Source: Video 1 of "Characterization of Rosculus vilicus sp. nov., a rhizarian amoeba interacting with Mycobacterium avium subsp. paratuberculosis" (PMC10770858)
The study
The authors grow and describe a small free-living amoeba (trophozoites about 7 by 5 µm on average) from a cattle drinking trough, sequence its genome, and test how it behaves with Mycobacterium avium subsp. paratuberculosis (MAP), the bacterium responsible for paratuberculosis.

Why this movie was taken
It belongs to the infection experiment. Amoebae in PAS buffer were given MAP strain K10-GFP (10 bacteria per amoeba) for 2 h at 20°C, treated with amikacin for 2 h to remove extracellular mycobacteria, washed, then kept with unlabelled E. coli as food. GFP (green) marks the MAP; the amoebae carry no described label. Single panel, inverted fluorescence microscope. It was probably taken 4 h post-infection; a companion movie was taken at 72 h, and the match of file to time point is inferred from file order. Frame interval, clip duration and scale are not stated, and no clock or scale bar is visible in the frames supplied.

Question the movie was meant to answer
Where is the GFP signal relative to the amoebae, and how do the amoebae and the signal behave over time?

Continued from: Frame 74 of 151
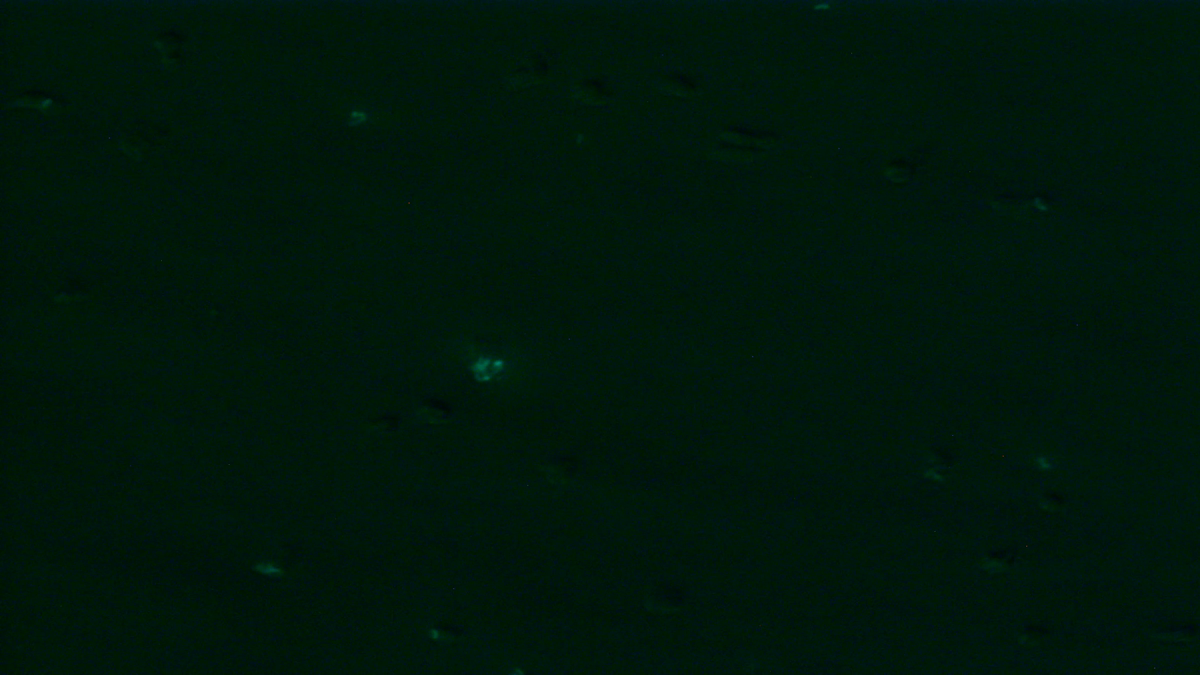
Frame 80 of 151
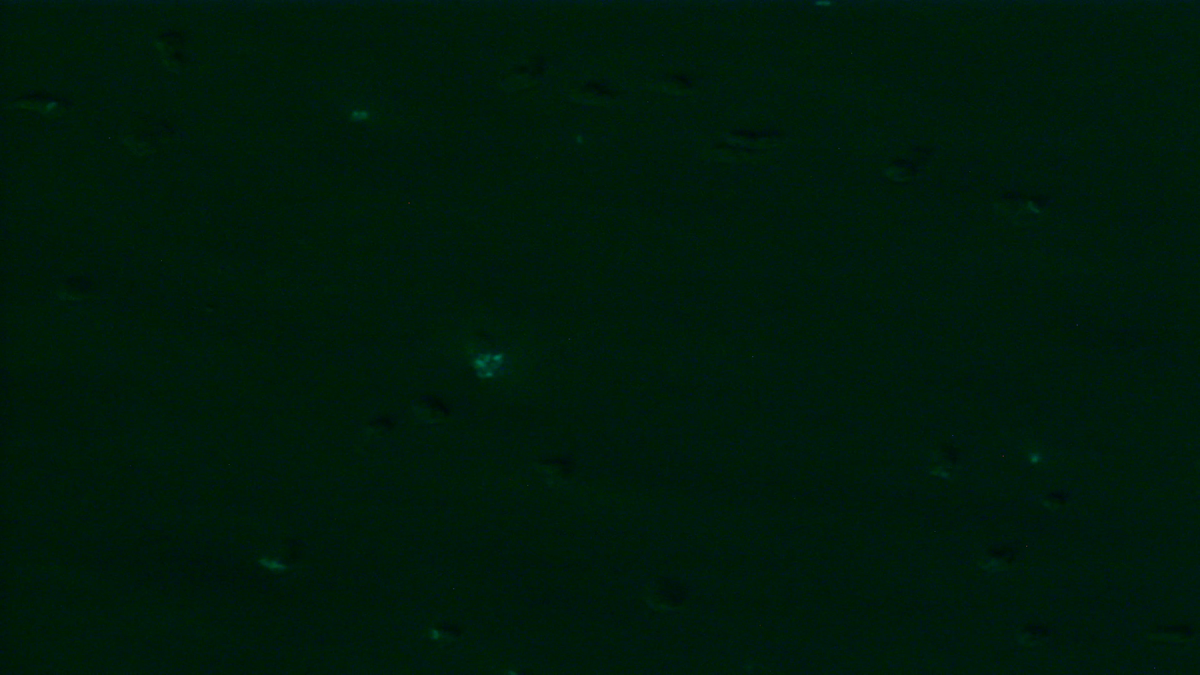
The GFP-bearing amoeba at the upper right continues to gather in its body. Its MAP focus moves further toward the neighbour, which the host still touches, and now lies against more compact host relief instead of at the tip of a stretched cell. This supports the rear-retraction reading, probably through cortical contraction, but bacteria attached to the surface could be drawn in too.

The lower-left amoeba creeps forward with its GFP trailing behind the faint shaded relief, and the carriers at the left edge and lower right also shift with their signal. MAP therefore still does not visibly stop its hosts crawling.

The heavily loaded central body moves little and its foci keep much the same open grouping, so the earlier loosening has not led to release. Faint relief beside the cluster may be host cytoplasm.

The free spot at right contracts to a compact point within a few frames and drifts slightly, probably a tumbling bacterium or small clump turning end-on, not MAP being digested.

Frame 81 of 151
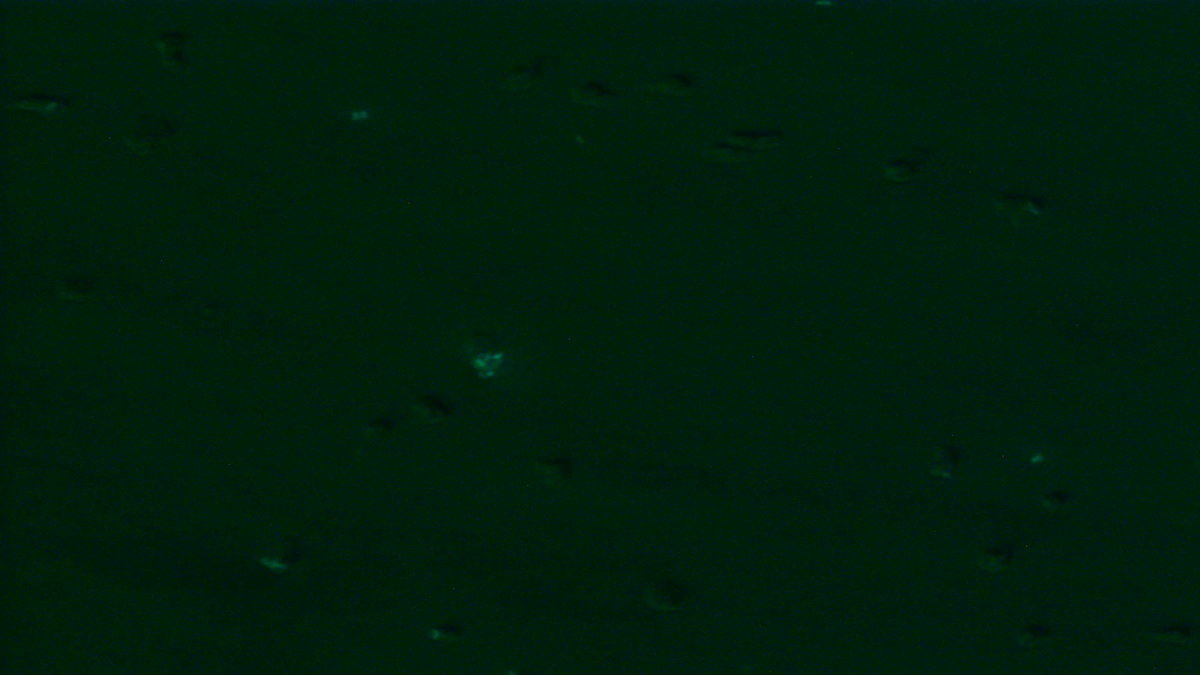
The amoebae and their MAP cargo hold nearly the same state over this single step, with no crawling, uptake or release resolvable. The heavily loaded central body keeps its foci in the same open grouping, and the lower-left amoeba keeps its elongated GFP signal behind its shaded relief, so bacteria in both stay fixed relative to one another.

The free spot at right changes most: it lengthens from a compact point back into a short streak, almost in place. This reversal supports the earlier reading of a bacterium or small clump tumbling end-on and back by Brownian motion, and argues against digestion or loss of GFP.

Host relief is slightly clearer as the field brightens. In the upper-right carrier, the cell remains gathered against its neighbour with the MAP focus at the end away from that contact. With better contrast the cell still looks compact, so its rear has really been drawn in. No signal appears in the neighbour.

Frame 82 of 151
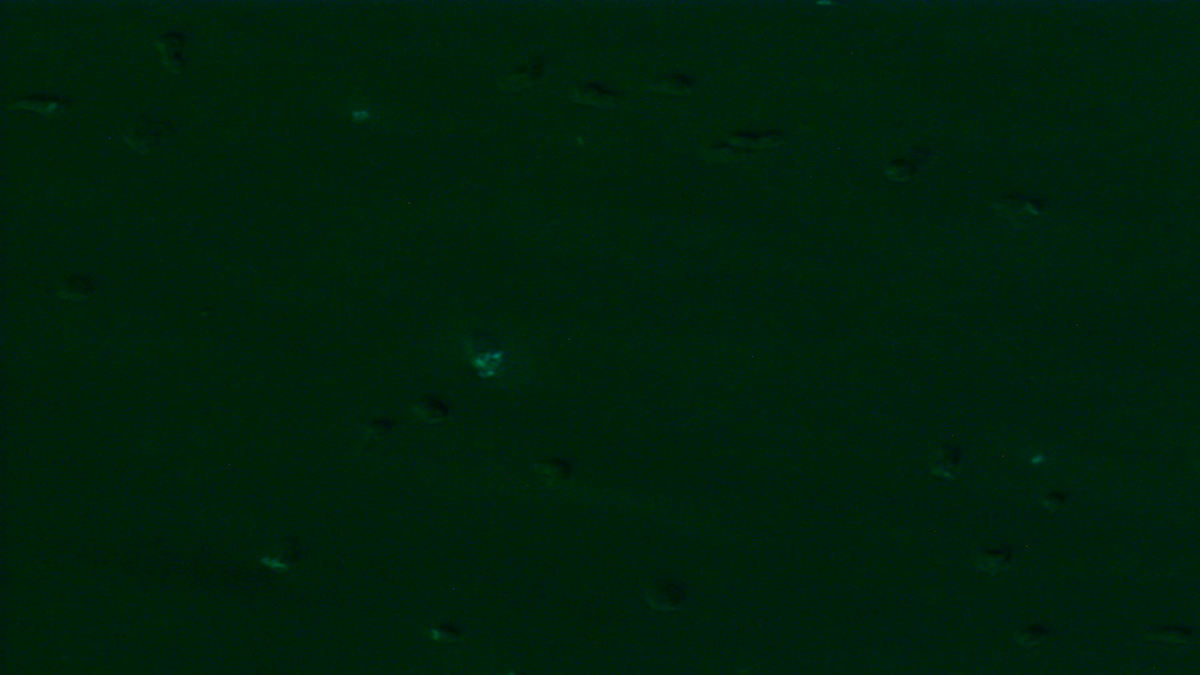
The amoebae and their MAP cargo change little over this step, and no crawling, uptake or release is resolvable. The heavily loaded central body keeps its foci grouped around dark gaps, but the faint, rounded relief next to them, on the side away from its two neighbours, is now easier to see. This is probably the GFP-poor part of the host, with MAP packed toward one end, and it makes a bare bacterial clump less likely. Relief is clearer in several other amoebae too, so this probably reflects better contrast, not a new pseudopod, and it does not show whether the bacteria lie inside or on the surface.

The lower-left amoeba keeps its elongated GFP signal beside its shaded relief. The free spot at upper left broadens slightly but stays two-lobed, probably by tumbling or a slight focus change.

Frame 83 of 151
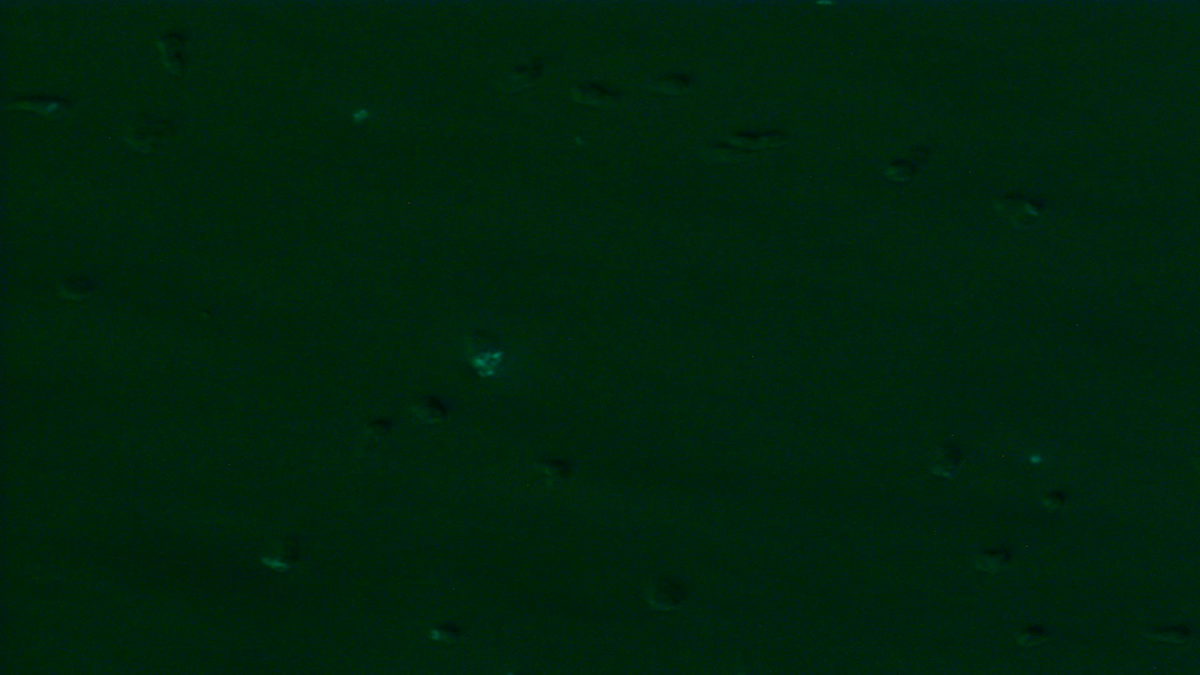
The amoebae and their MAP cargo stay in nearly the same state, with no crawling, uptake or release resolvable over this step. The lower-left amoeba keeps its elongated GFP signal along one side of the body, and its shaded relief beside that signal is now easier to see. The background brightens as well, so this is probably better contrast and not a cell swelling or extending a pseudopod. It does tie the signal more firmly to a host, though bacteria in phagosomes and bacteria on the surface would both look like this. The heavily loaded central body also keeps its foci grouped at one end of its faint relief.

Only the free spots change visibly. The one at right shortens again from a streak to a compact point, and the one at upper left becomes slanted, both almost in place. Such repeated, reversible changes fit unattached bacteria or small clumps tumbling by Brownian motion, although slight focus shifts could contribute.

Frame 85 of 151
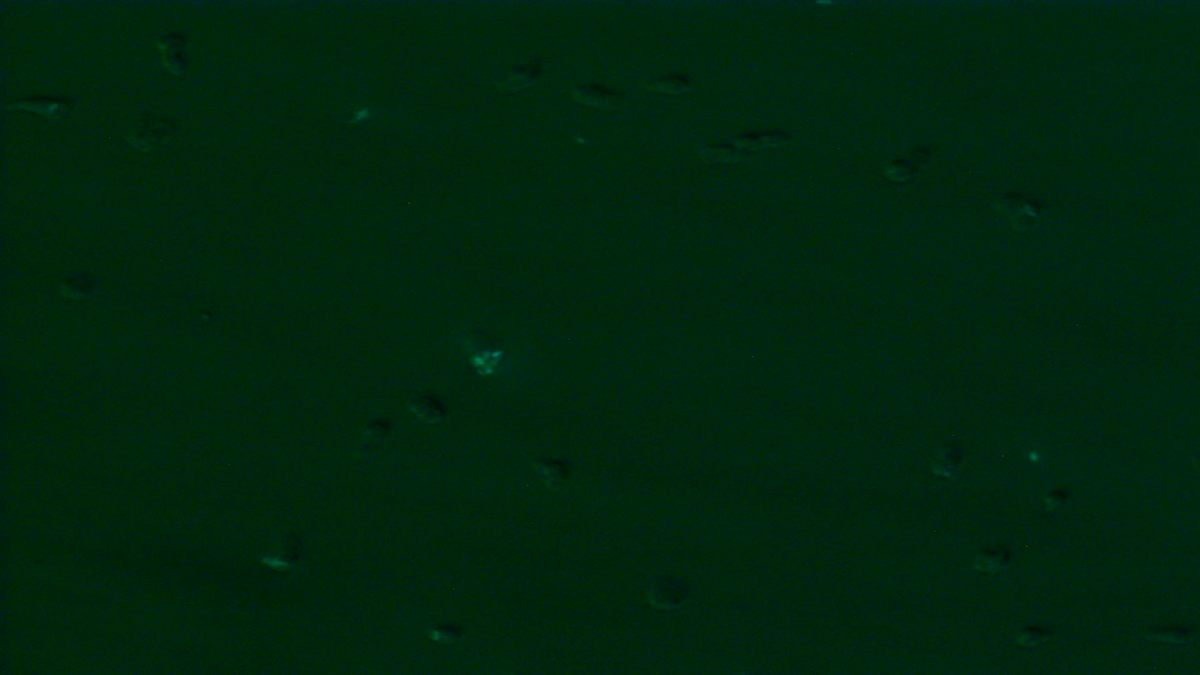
The amoebae and their MAP cargo again hold nearly the same state, with no crawling, uptake or release resolvable over these two steps. The heavily loaded central body keeps its foci grouped at one end of its faint relief, and the lower-left amoeba keeps its elongated GFP signal beside its shaded body. In both, the bacteria keep their positions relative to the host, but this cannot tell phagosomes from firm surface attachment.

The free spots remain the most mobile signals. The one at upper left thins into a slanted streak with a faint extension, while the one at right stays compact and drifts only slightly, as tumbling bacteria or small clumps would. A very faint spot near the upper group of amoebae becomes clearer by the last frame. It is probably a bacterium moving back toward focus, since a gain in GFP expression would be unlikely over so short a step; sharper host relief elsewhere suggests that focus or contrast also contributes.

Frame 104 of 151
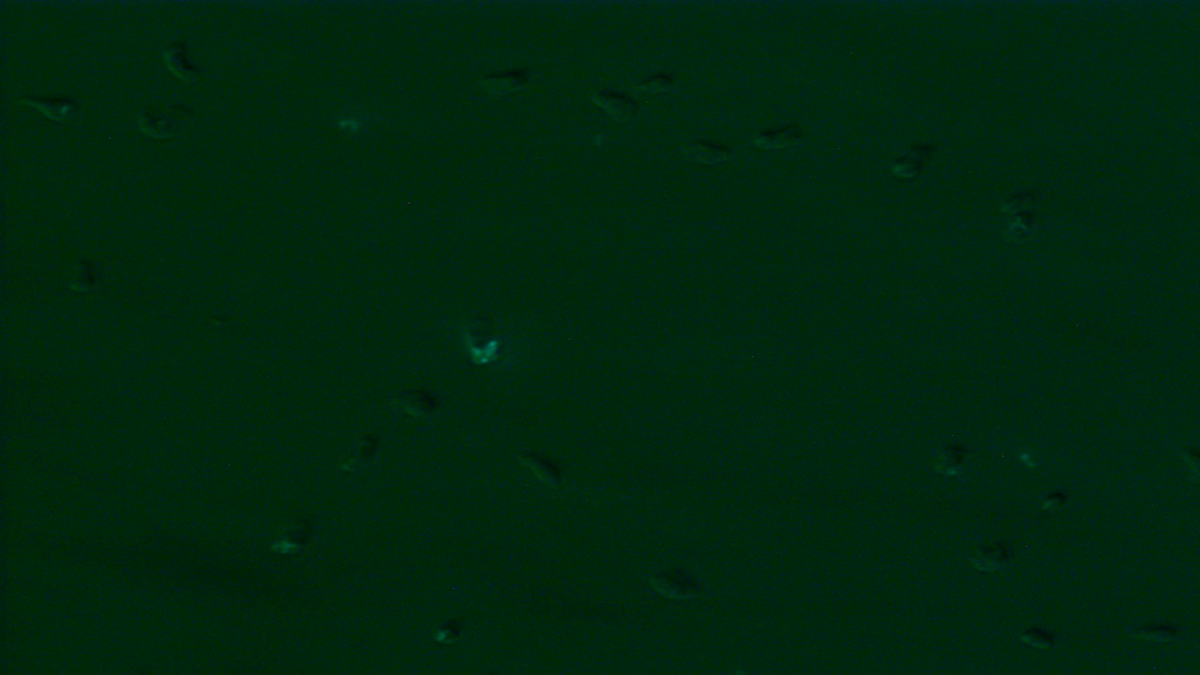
The amoebae are crawling and reshaping again, and two carriers drag their MAP cargo at the trailing end. The heavily loaded central body edges away from its two neighbours. Its relief lengthens on the leading side while the foci gradually gather into a cup at the rear, with a faint arm of signal running along one flank. Bacteria packed behind a dark, GFP-poor region, probably vacuole or cytoplasm, would look like this, which makes a bare clump still less likely. Bacteria adhering to the rear would, however, move similarly.

The lower-left carrier advances too, and its streak of signal becomes more compact. The left-edge carrier does the opposite: it moves with its focus in the broad front part of the body and a thin, GFP-poor tail behind, so MAP is not always at the rear.

The upper-right carrier turns along its neighbour, spreading a broad, GFP-poor edge on the far side, so its focus is left near the contact.

The two amoebae sliding past each other toward the upper right come apart, with a gap appearing midway through the interval. They have exchanged sides, which fits contact and not fusion, and neither shows clear MAP signal.

The free spots turn, drift slightly and become two-lobed or dimmer, probably by tumbling; none is engulfed.

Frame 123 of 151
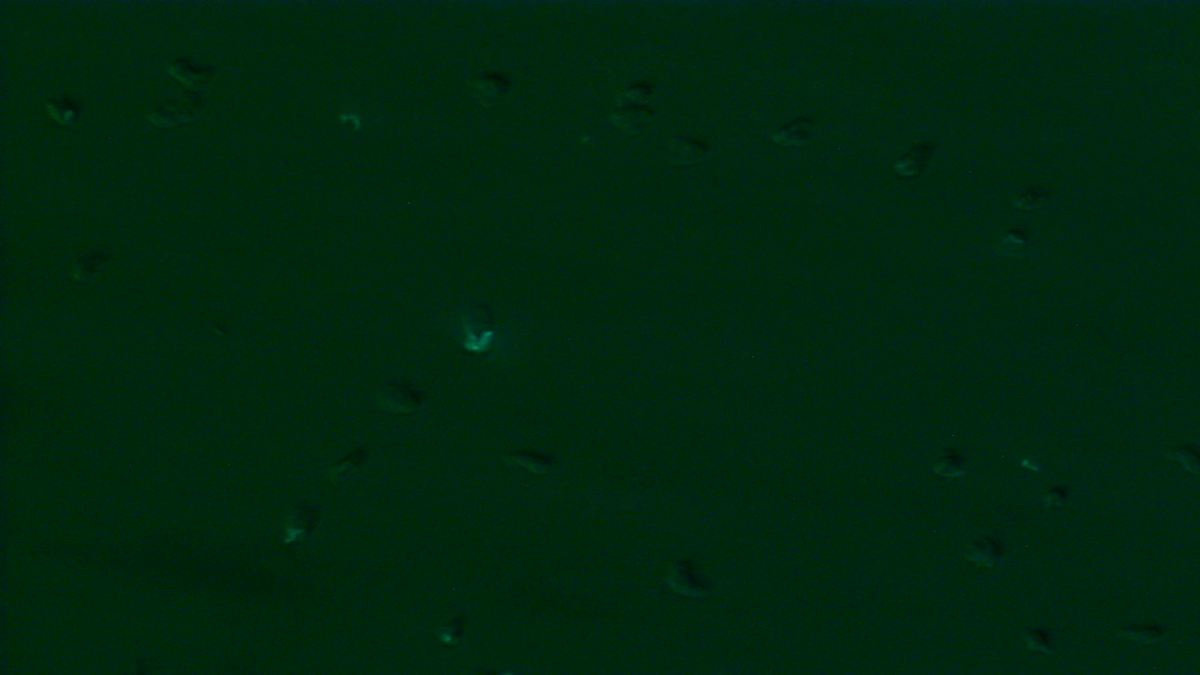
The upper-right carrier and its neighbour come apart, and MAP stays with only one of them. A gap opens between them in the first third of the interval and then widens, leaving a GFP-bearing amoeba and one with no clear signal. These two were separate cells before the carrier reached across, so this is a contact breaking and not a division. The carrier leaves with its broad, GFP-poor edge in front and its focus behind, toward the neighbour. Contact lasting tens of frames has therefore not led to visible transfer of MAP.

The left-edge carrier changes shape clearly: its thin tail shortens gradually into a compact body while its GFP stays in the cell body. Actomyosin contraction is the probable driver.

The lower-left carrier advances, its signal gathering into a more compact patch at the rear. The central body also creeps on, its cup of foci still trailing GFP-poor relief, so this polarity persists. Trailing surface bacteria remain possible. Free spots bend and turn nearly in place; none is engulfed.

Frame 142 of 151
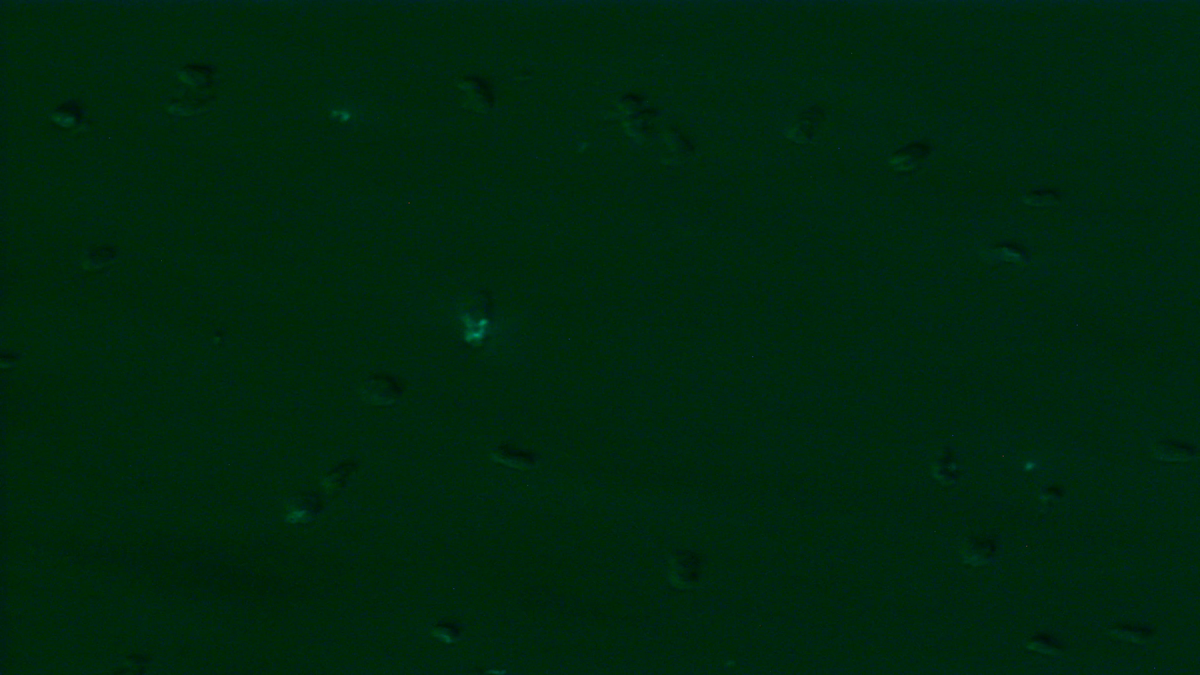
The amoebae keep crawling and forming new contacts, with MAP still riding at the rear of the lower-left and central carriers. The lower-left carrier advances by roughly half a body length, while the unlabelled amoeba ahead of it shifts slightly back toward it, so the gap closes gradually until the two nearly touch. GFP stays at the carrier's far end, away from the approaching contact, and none appears in the neighbour. Proximity alone has therefore not led to visible transfer.

In the heavily loaded central body, the cup breaks up gradually into more distinct foci around dark gaps, still behind the same GFP-poor relief. The polarity thus outlasts the rearrangement, which fits phagosomes being jostled within one region of the cell, though a flexible clump attached to the rear could also reshape.

The carrier on the right shows cargo moving relative to its host: as the cell pushes out a new rim, its faint streak swings from the edge into the body outline, shortens and fades toward background. Transport of a phagosome would look like this, but so would a bacterium carried over the upper surface or turning end-on.

The upper-right carrier moves further from its former neighbour and flattens, with its faint GFP staying with it. The bottom carrier also reshapes and keeps its signal. Upper amoebae crowd together without evident fusion, while free spots tumble nearly in place and none is engulfed.

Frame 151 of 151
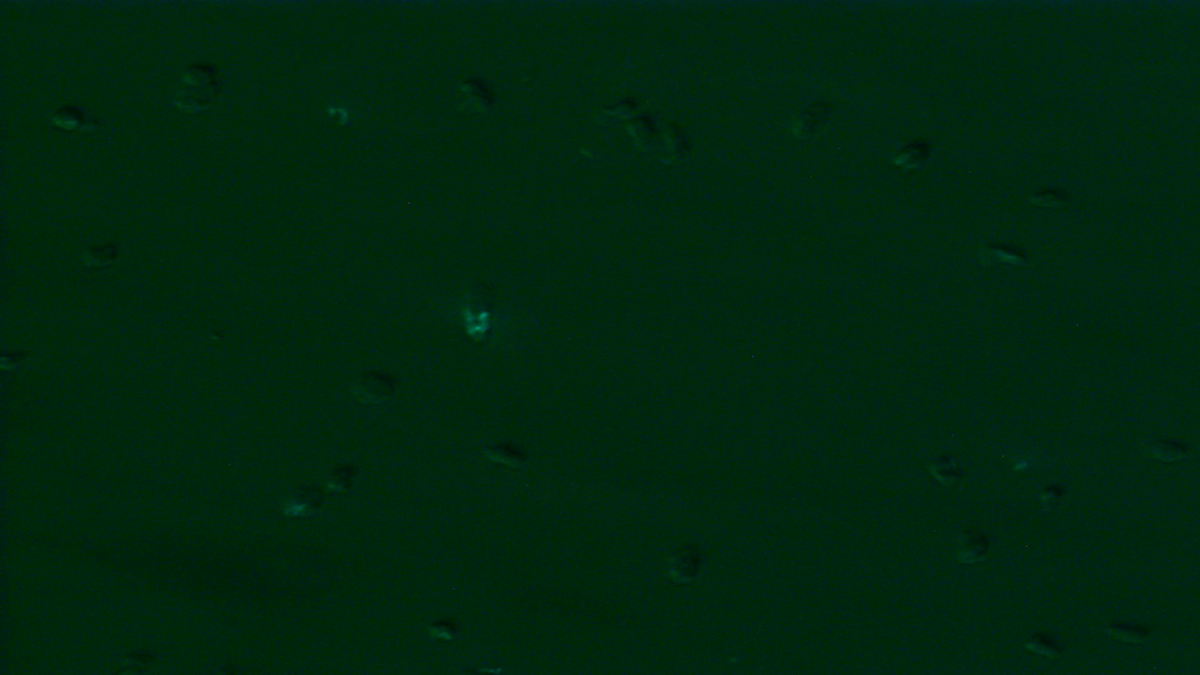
The amoebae end the movie still crawling, and most carriers clearly retain MAP; in the carrier on the right the focus is now so faint that it is hard to tell from background, so its retention there cannot be judged. In the heavily loaded central body, the foci draw into a slightly tighter, notched group and advance a little toward the GFP-poor relief, which stays on the leading side. The lower-left carrier also creeps forward, and the gap to the amoeba ahead narrows a little more. Its GFP stays at the far end. A bright edge sharpens in the neighbour, but it matches the shading of unlabelled cells and is not clear GFP. The two amoebae stacked near the upper left now share one rounder outline; overlap or contact is likelier than fusion, given the separations seen earlier.

The free spot at upper left bends from two lobes back into a hook, a shape it has taken before, so it is probably a small flexible chain turning, not a single bacterium. The one at right lengthens and dims, as tumbling would produce.

Across the movie, MAP travels with motile hosts, without clear uptake, release, transfer or lysis. That supports carriage, but does not prove that the bacteria are inside phagosomes or alive.

